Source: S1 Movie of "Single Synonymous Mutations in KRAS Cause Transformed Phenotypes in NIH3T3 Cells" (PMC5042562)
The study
The authors made stable, pooled NIH3T3 mouse fibroblast lines expressing human KRAS-4B from a CMV promoter: wild type, the oncogenic missense mutant G12V, or one of nine single-nucleotide synonymous changes at glycines G12, G13 or G60. They compared KRAS protein level, signalling, growth, contact inhibition, morphology and invasion between the lines.

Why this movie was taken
It belongs to the 21-day colony forming (contact inhibition) assay, in which cells are seeded in 6-well plates and left to grow to and past confluence. It shows one well of the 180 T->C line (synonymous change at G60) on polylysine-coated plastic, around the time the cells reach confluence. Single panel, greyscale transmitted light, apparently phase contrast (the imaging mode is not stated for this movie); no fluorescent marker. One frame every 10 s for 2 min, 13 frames. No clock or scale bar is visible in the frames supplied, and the scale is not stated. No drug treatment is mentioned.

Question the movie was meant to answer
How does the cell layer in this well behave over two minutes, and does anything change in its arrangement or position?

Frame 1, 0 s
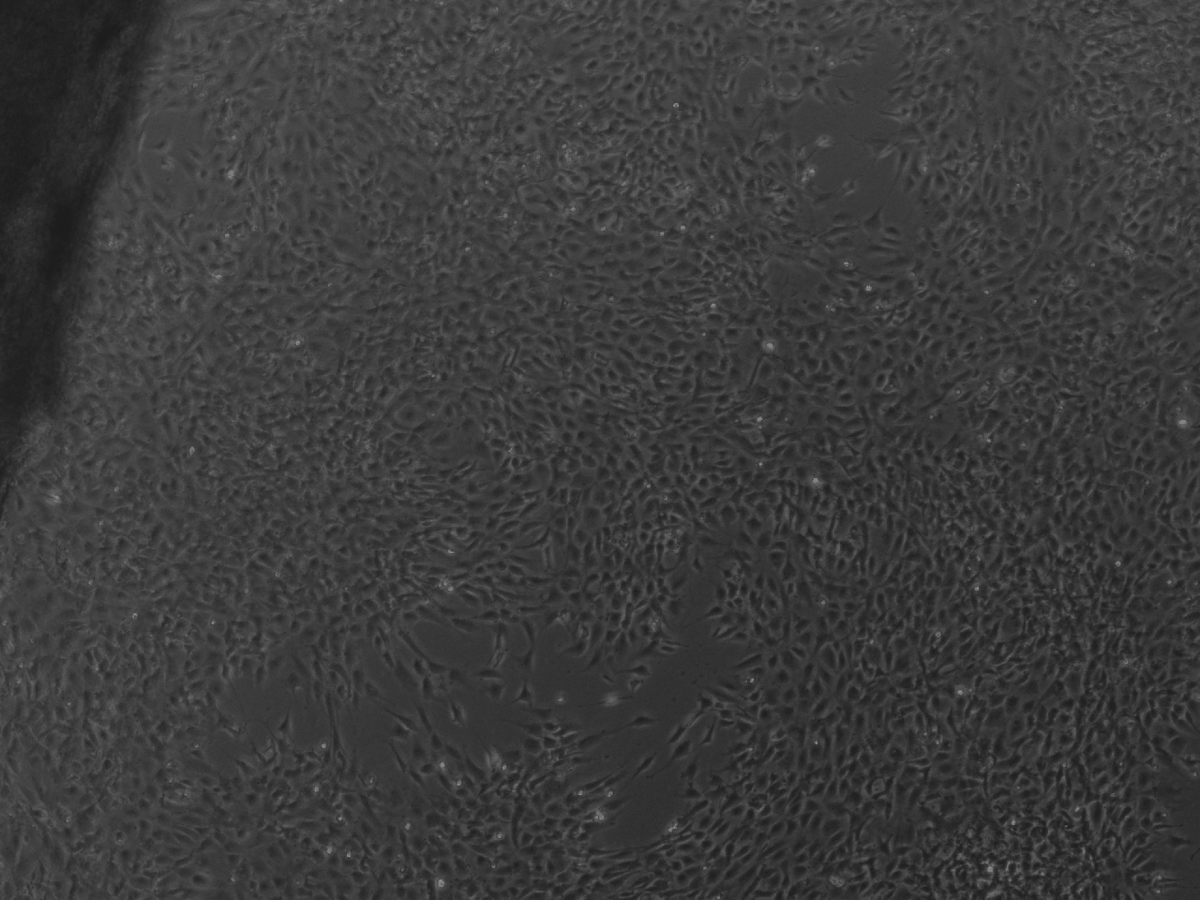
These are NIH3T3 fibroblasts, which grip the plastic through integrin adhesions, pull on it with actomyosin, and link to one another through cadherin contacts. In normal 3T3 cultures, crowding slows division and crawling, so growth stalls near a single layer. KRAS works against that brake: bound to GTP, it drives the RAF-MEK-ERK and PI3K pathways. The 180 T->C change leaves glycine 60 intact, so any effect should come from how much KRAS is made, or possibly how it folds during translation, rather than from an altered sequence. Polylysine adds charge-based attachment. The test is whether this crowded layer, with its balance of cell-cell tension and substrate grip, holds its place over two minutes, which is too short for growth to matter.

At present the layer is nearly confluent. Most cells are packed into a cobblestone-like sheet, while cells bordering the remaining bare patches are spindle-shaped and extend processes into the open space, as fibroblasts do when neighbours do not confine them. Scattered rounded, refractile cells are probably mitotic, dying or loosely attached; one frame cannot separate these. The dense, opaque region at one margin may be the well wall or a thick, folded edge of the cell sheet; movement relative to the cells would help decide.

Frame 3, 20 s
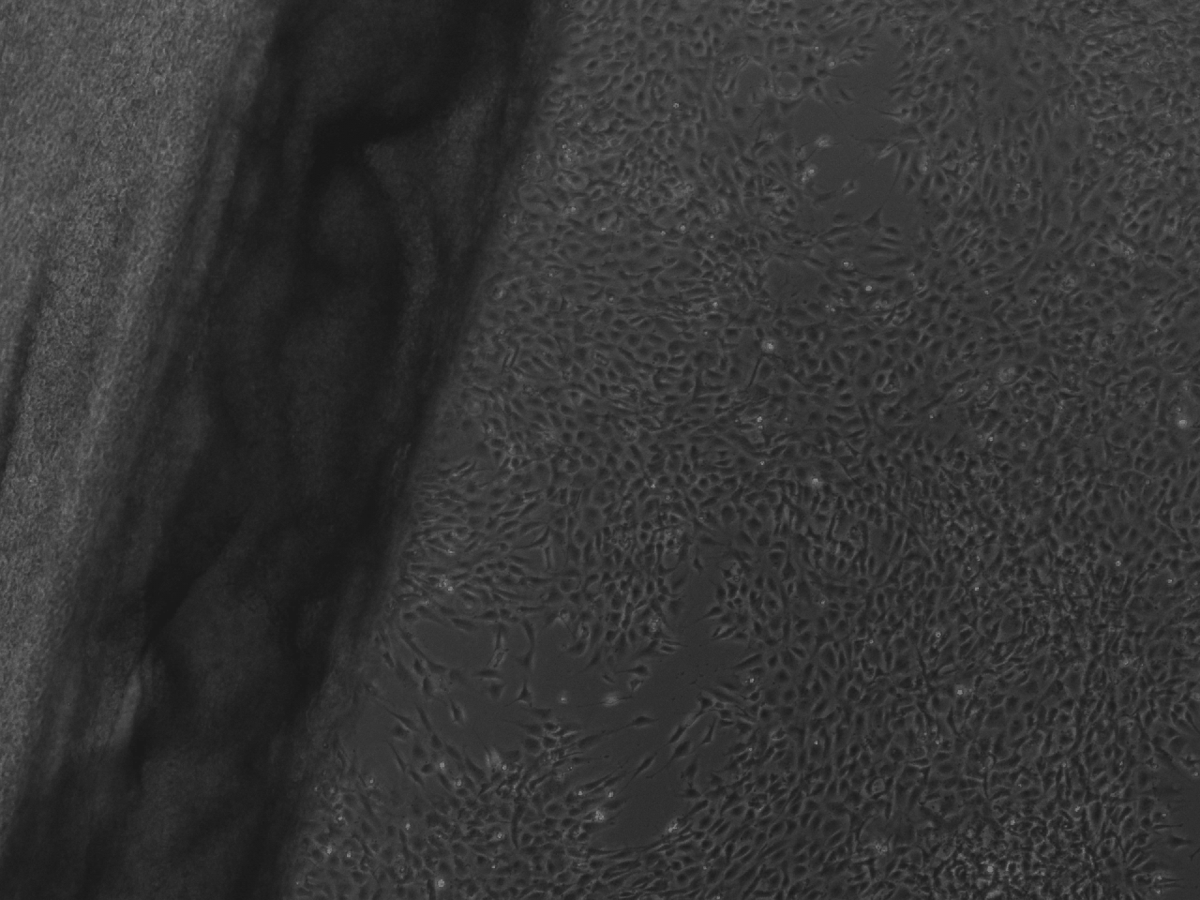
The cell layer is coming away as a connected sheet. The opaque region is its thick, folded or rolled margin, not the well wall as I had allowed, because it sweeps inward while the cells and bare patches ahead keep their positions, which also rules out stage drift. The margin crosses about seven cell widths in the first 10 s and nearly twenty in the second, far too fast for crawling or division.

Tension stored in the connected cells and their matrix, released as integrin adhesions fail, could drive this; each lost grip would load the next, which could explain the speeding up. It need not be live actomyosin contraction: in other work, overcrowded NIH3T3 layers on polylysine-treated rubber peel off as sheets, often after shaking or a medium change, and still shrink when actin remodelling is blocked (PMC13274700). Fluid flow or a disturbance of the plate could therefore contribute. Cells just ahead look undeformed, so strain appears confined to the front. It is unclear whether they are being peeled up or merely covered by an overlying flap. Behind the front lies finely textured, streaked material, probably compacted, out-of-focus cell sheet rather than clean plastic.

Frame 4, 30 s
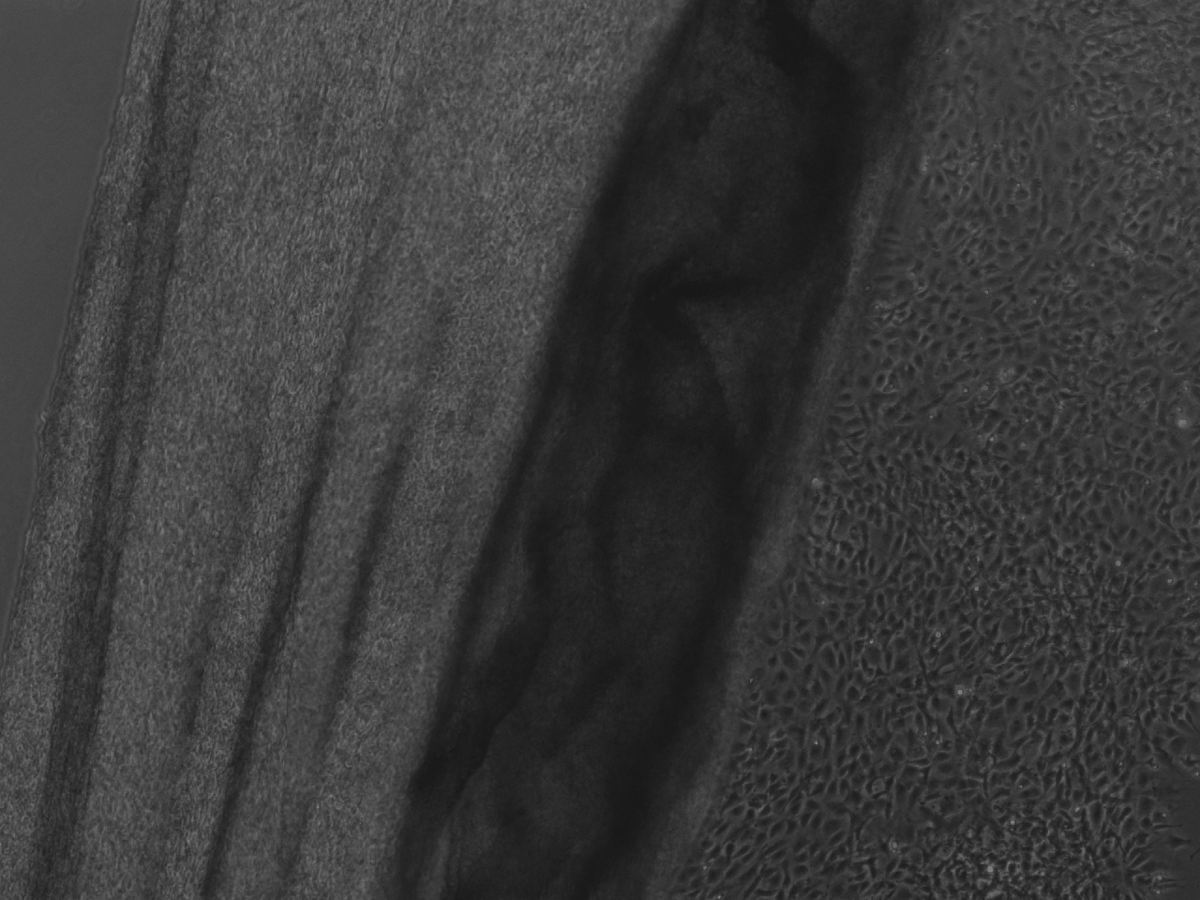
The sheet keeps detaching and retracting as one connected piece, its front crossing more than another twenty cell widths in 10 s. Its trailing edge has now entered view, with smooth, apparently bare plastic behind it. No attached layer reappears there, which favours peeling over a flap sliding across intact cells, although that strip's earlier contents are not known.

Behind the thick front, the material I called streaked resolves into densely packed cell outlines, finer in grain than the still-attached layer. Cells that have lost their grip probably shorten while junctions or shared matrix keep them joined, by active actomyosin or by passive recoil; overlapping layers could also make the grain finer. Folds run roughly parallel to the front, as expected if the sheet shortens along its direction of travel. The thick band keeps its internal creases and about the same width as it advances, so it seems carried along rather than tightly rolled. Attached cells farther ahead hold position, so their adhesions still resist the pull. Published peeling of NIH3T3 sheets takes minutes (PMC13274700), so a sweep this quick makes an added push from fluid or a disturbance of the plate more plausible.

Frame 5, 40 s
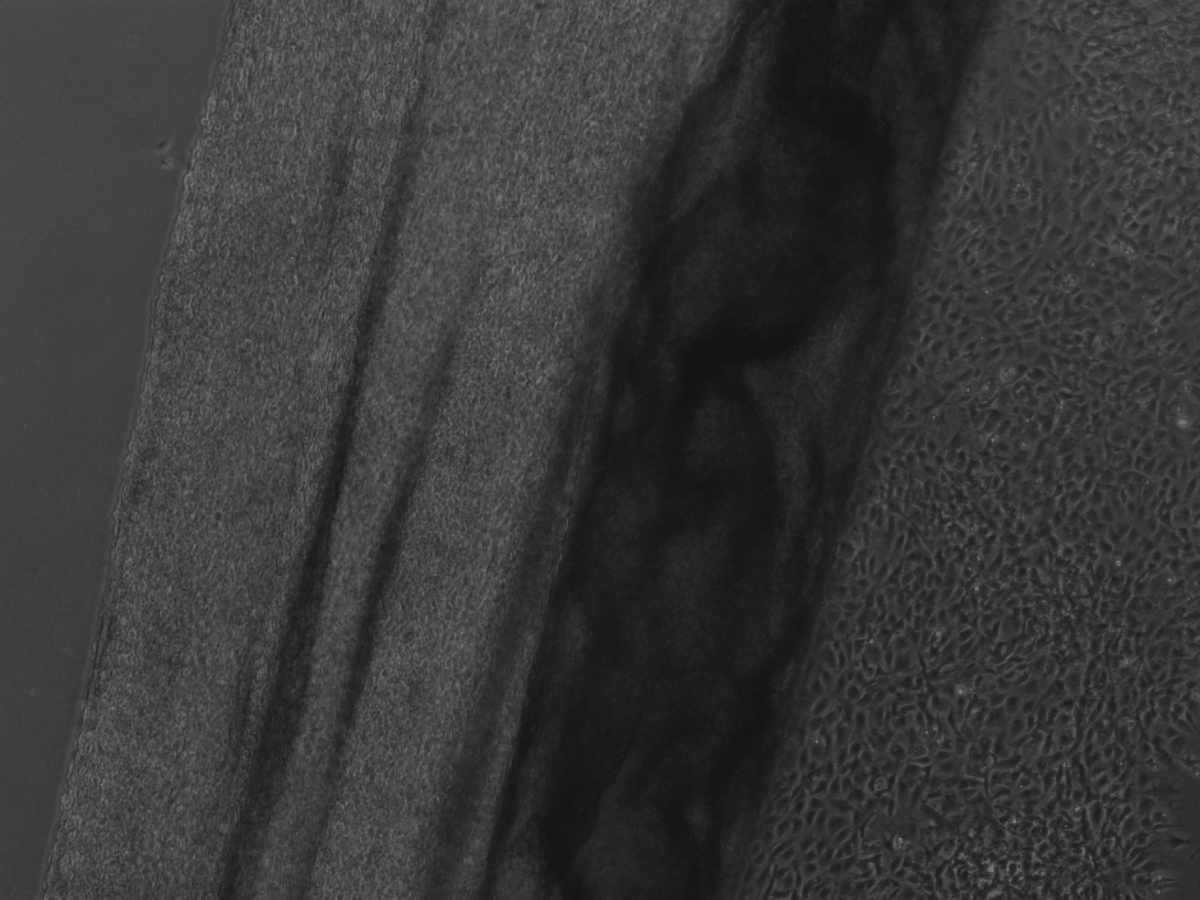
The sheet is still retracting, but it has slowed sharply: its front crosses about five cell widths, against more than twenty in the previous 10 s. The trailing edge moves slightly farther than the front, so the sheet has shortened a little along its direction of travel. Continued contraction or elastic recoil would explain this, though a passive sheet pushed against resistance could compress the same way.

The slowing suggests that much of the stored tension has been spent, or that attached cells ahead now offer more resistance through their adhesions; fluid drag would add to either. Strain has begun to reach those cells, but only weakly: some near the front are nudged forward by up to a quarter of a cell width, whereas none had moved during the fast sweep.

Newly uncovered plastic behind is almost clean, with one small remnant, although attached cells filled that strip at 0 s. The layer there has therefore been lifted, which further favours peeling over a flap sliding across intact cells. The thick band keeps its width, but its creases deepen and shift, so it is buckling as it moves, not simply being carried along as I said.

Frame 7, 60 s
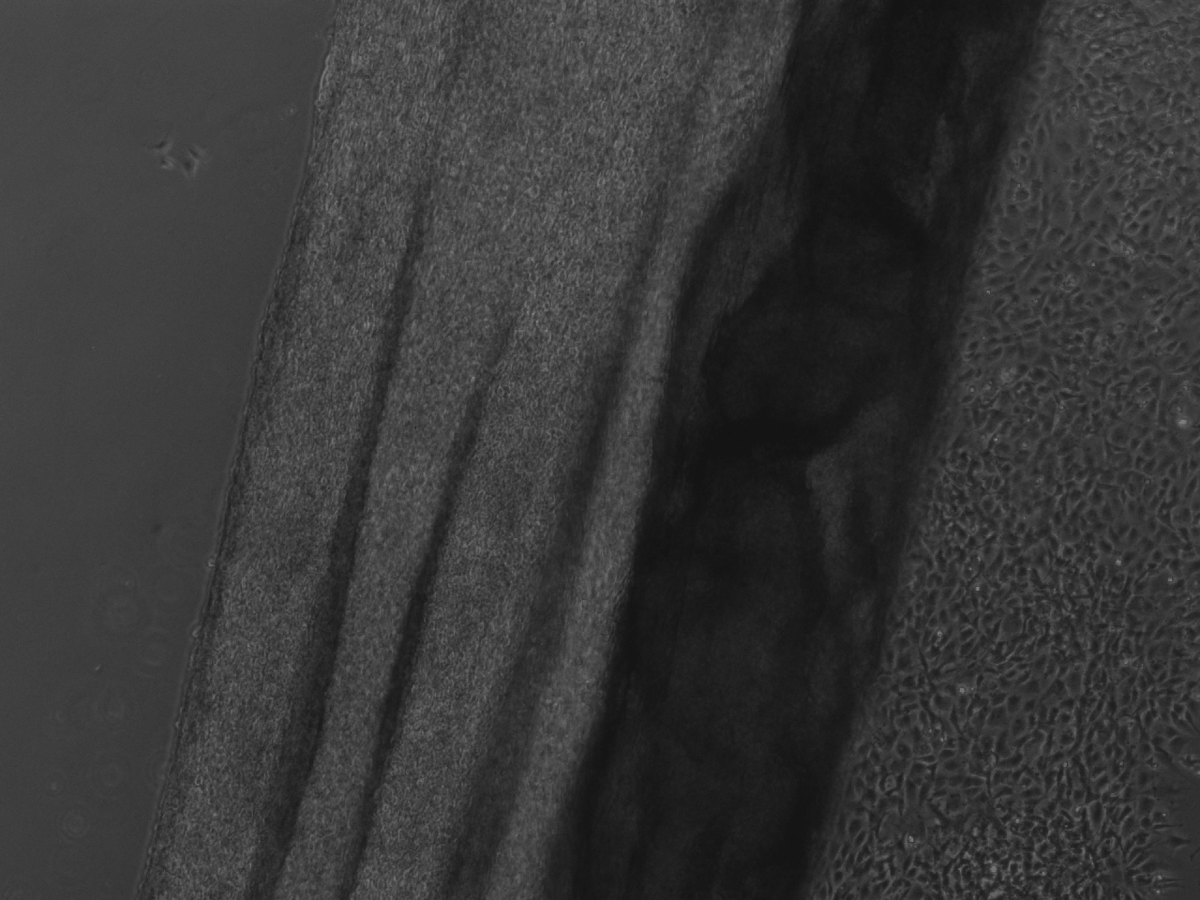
The sheet is still detaching, but its retraction is now uneven. Its front moves less than one cell width in the first 10 s, then three to four in the next, with the trailing edge covering roughly twice its earlier distance. While the front stalls, some attached cells ahead are drawn forward by up to half a cell width; when it slips, they move less. This fits adhesions ahead resisting until tension builds up and a group of them fails, though pulsed fluid drag could do the same.

The trailing edge gains on the front, so the sheet keeps shortening. The folds do not all tighten, however: the pale strip behind the thick band widens, so slack is being redistributed. Fold tips and creases also drift along the front, so the sheet moves obliquely, pulled or pushed from outside the field.

A second small remnant now sits beside the first on the exposed plastic, and both stay fixed. They are spread cells that occupied exactly these positions at 0 s, in a small bare patch, so their grip outlasted any links to the sheet, which supports peeling. The attached cells ahead are displaced only slightly and still look undeformed.

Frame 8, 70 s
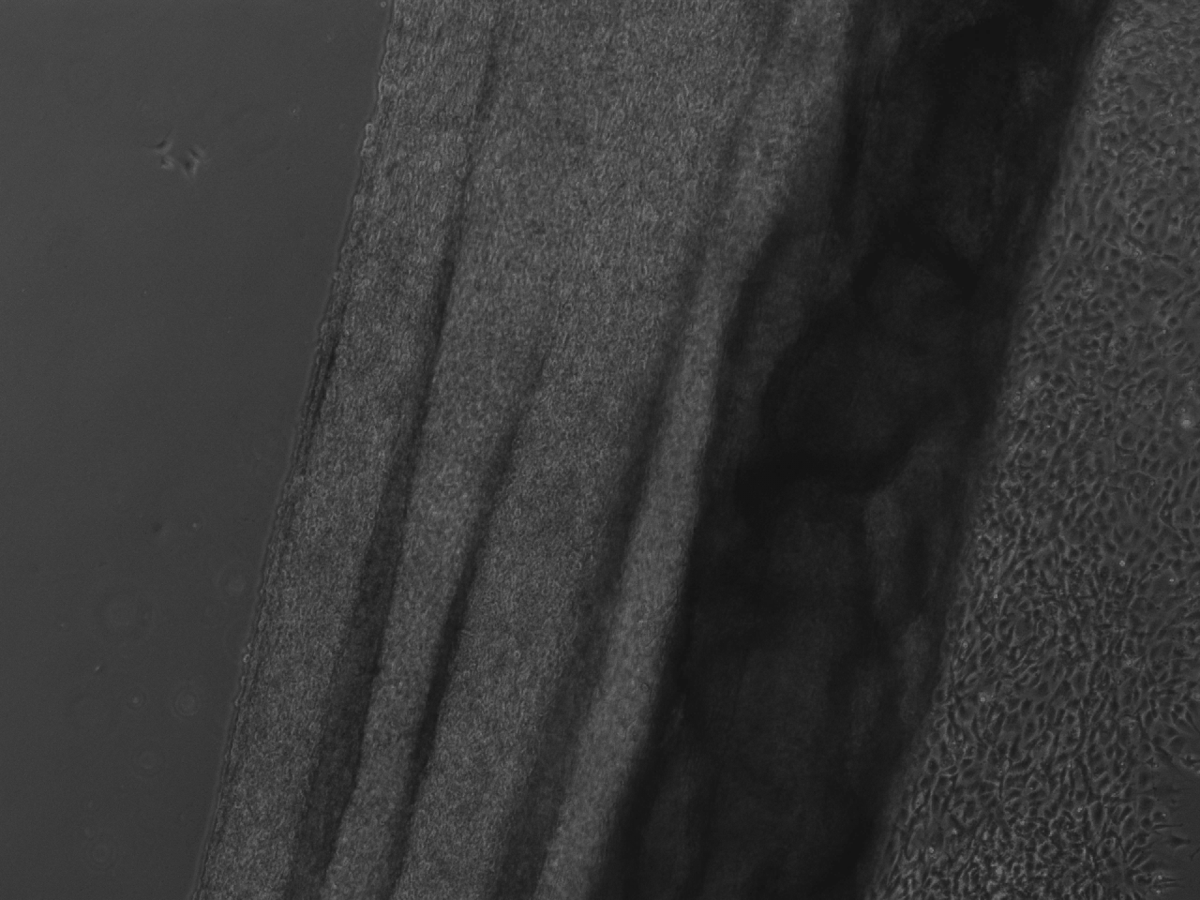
The sheet's pull now reaches the attached layer ahead. Cells beside the front, which had barely moved, are displaced forward by about two cell widths; the shift fades with distance, to half a width some twelve cells ahead, and cells beyond that hold. The layer in between is squeezed across the front by roughly a fifth. The nearest adhesions are therefore failing or stretching while distant ones resist, and cell-cell or matrix links pass the load between them. A flap dragging on the cells beneath it could produce part of this.

The sheet itself shifts almost as a unit. Its front and trailing edge each advance three to four cell widths, much as the front did in the previous 10 s, and its length barely changes, so ongoing shortening of the sheet is not needed to explain this step. A pull from tissue outside the field or fluid drag would serve, and the folds and creases again drift obliquely along the front.

The thick band does not clearly widen, so any tissue it has gathered is packed into its layers. The plastic left behind stays bare apart from its fixed remnants. The rearmost fold broadens and fine parallel lines sharpen along part of the trailing edge, probably where that free margin is buckling or curling.

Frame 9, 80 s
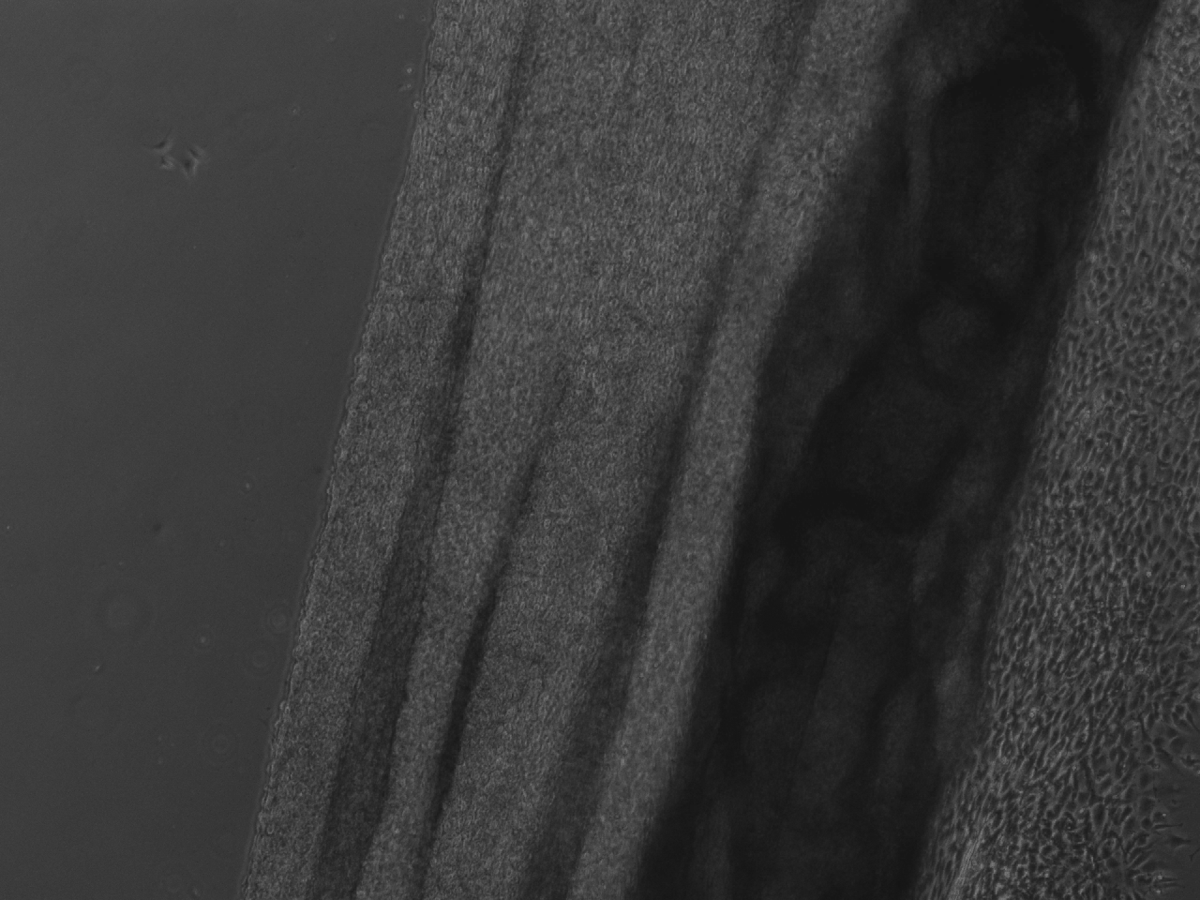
A broad belt of the layer ahead has now come loose. Its cells beside the front move forward by four to five cell widths, farther than the front itself, and the shift dies out over about fourteen cells. They cannot have kept their original grip, so adhesion is failing well ahead of the thick band, with tissue links carrying the load. These cells also turn strongly parallel to the front. Because the belt shortens across the front, they are being squeezed together rather than drawn out; pale parallel lines in part of it look like the first pleats.

The sheet slips on more slowly, its front and trailing edge each advancing about three cell widths with little change in length. The thick band's creases and the fold tips slide along the front as well as forward, so the pull or push on the sheet remains oblique. Several faint, floating specks over the bare plastic drift the same way by a similar distance, so medium is probably moving with the sheet, though whether it drives or follows is unclear.

The fixed remnants stay sharp, which argues against a general focus shift. The fine lines at the trailing margin have faded, suggesting that its buckle or curl has relaxed.

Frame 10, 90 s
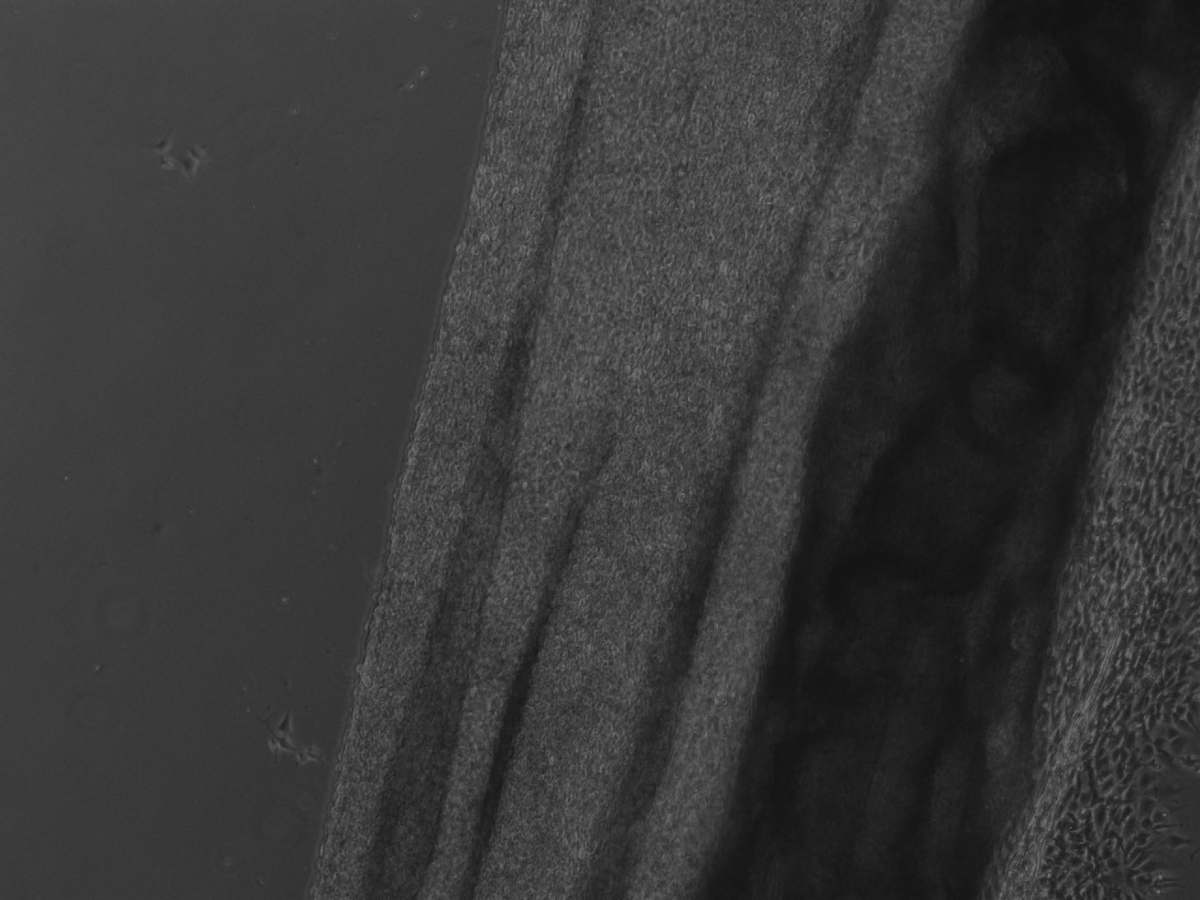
The loosened belt ahead is now pleating. Its cells move forward by two to more than three cell widths and are packed parallel to the front, and a pale bundle of fine wrinkles has formed where they meet cells that still hold, including those bordering the bare patch. The layer is being shoved up against its own remaining adhesions, so the wrinkles mark tissue compressed across the front, and their far side probably marks where grip still survives. A thin lip of sheet sliding over the cells is less likely, because cells could be followed moving within this belt.

The sheet translates faster again, its front and trailing edge advancing four to five cell widths, half as far again as in the previous step, with almost no change in length. This uneven pace fits renewed slip after resistance, or a pulsed pull or flow, better than a steady one. Fold tips and creases still travel along the front as well as forward, so the force remains oblique.

The passing trailing edge has uncovered another small cluster of spread cells, at least one of which stood in the same place at 0 s; peeling has left the most firmly attached cells behind. Some floating specks drift about as far as the sheet, while those that stay put probably lie on the plastic, so medium is moving too.

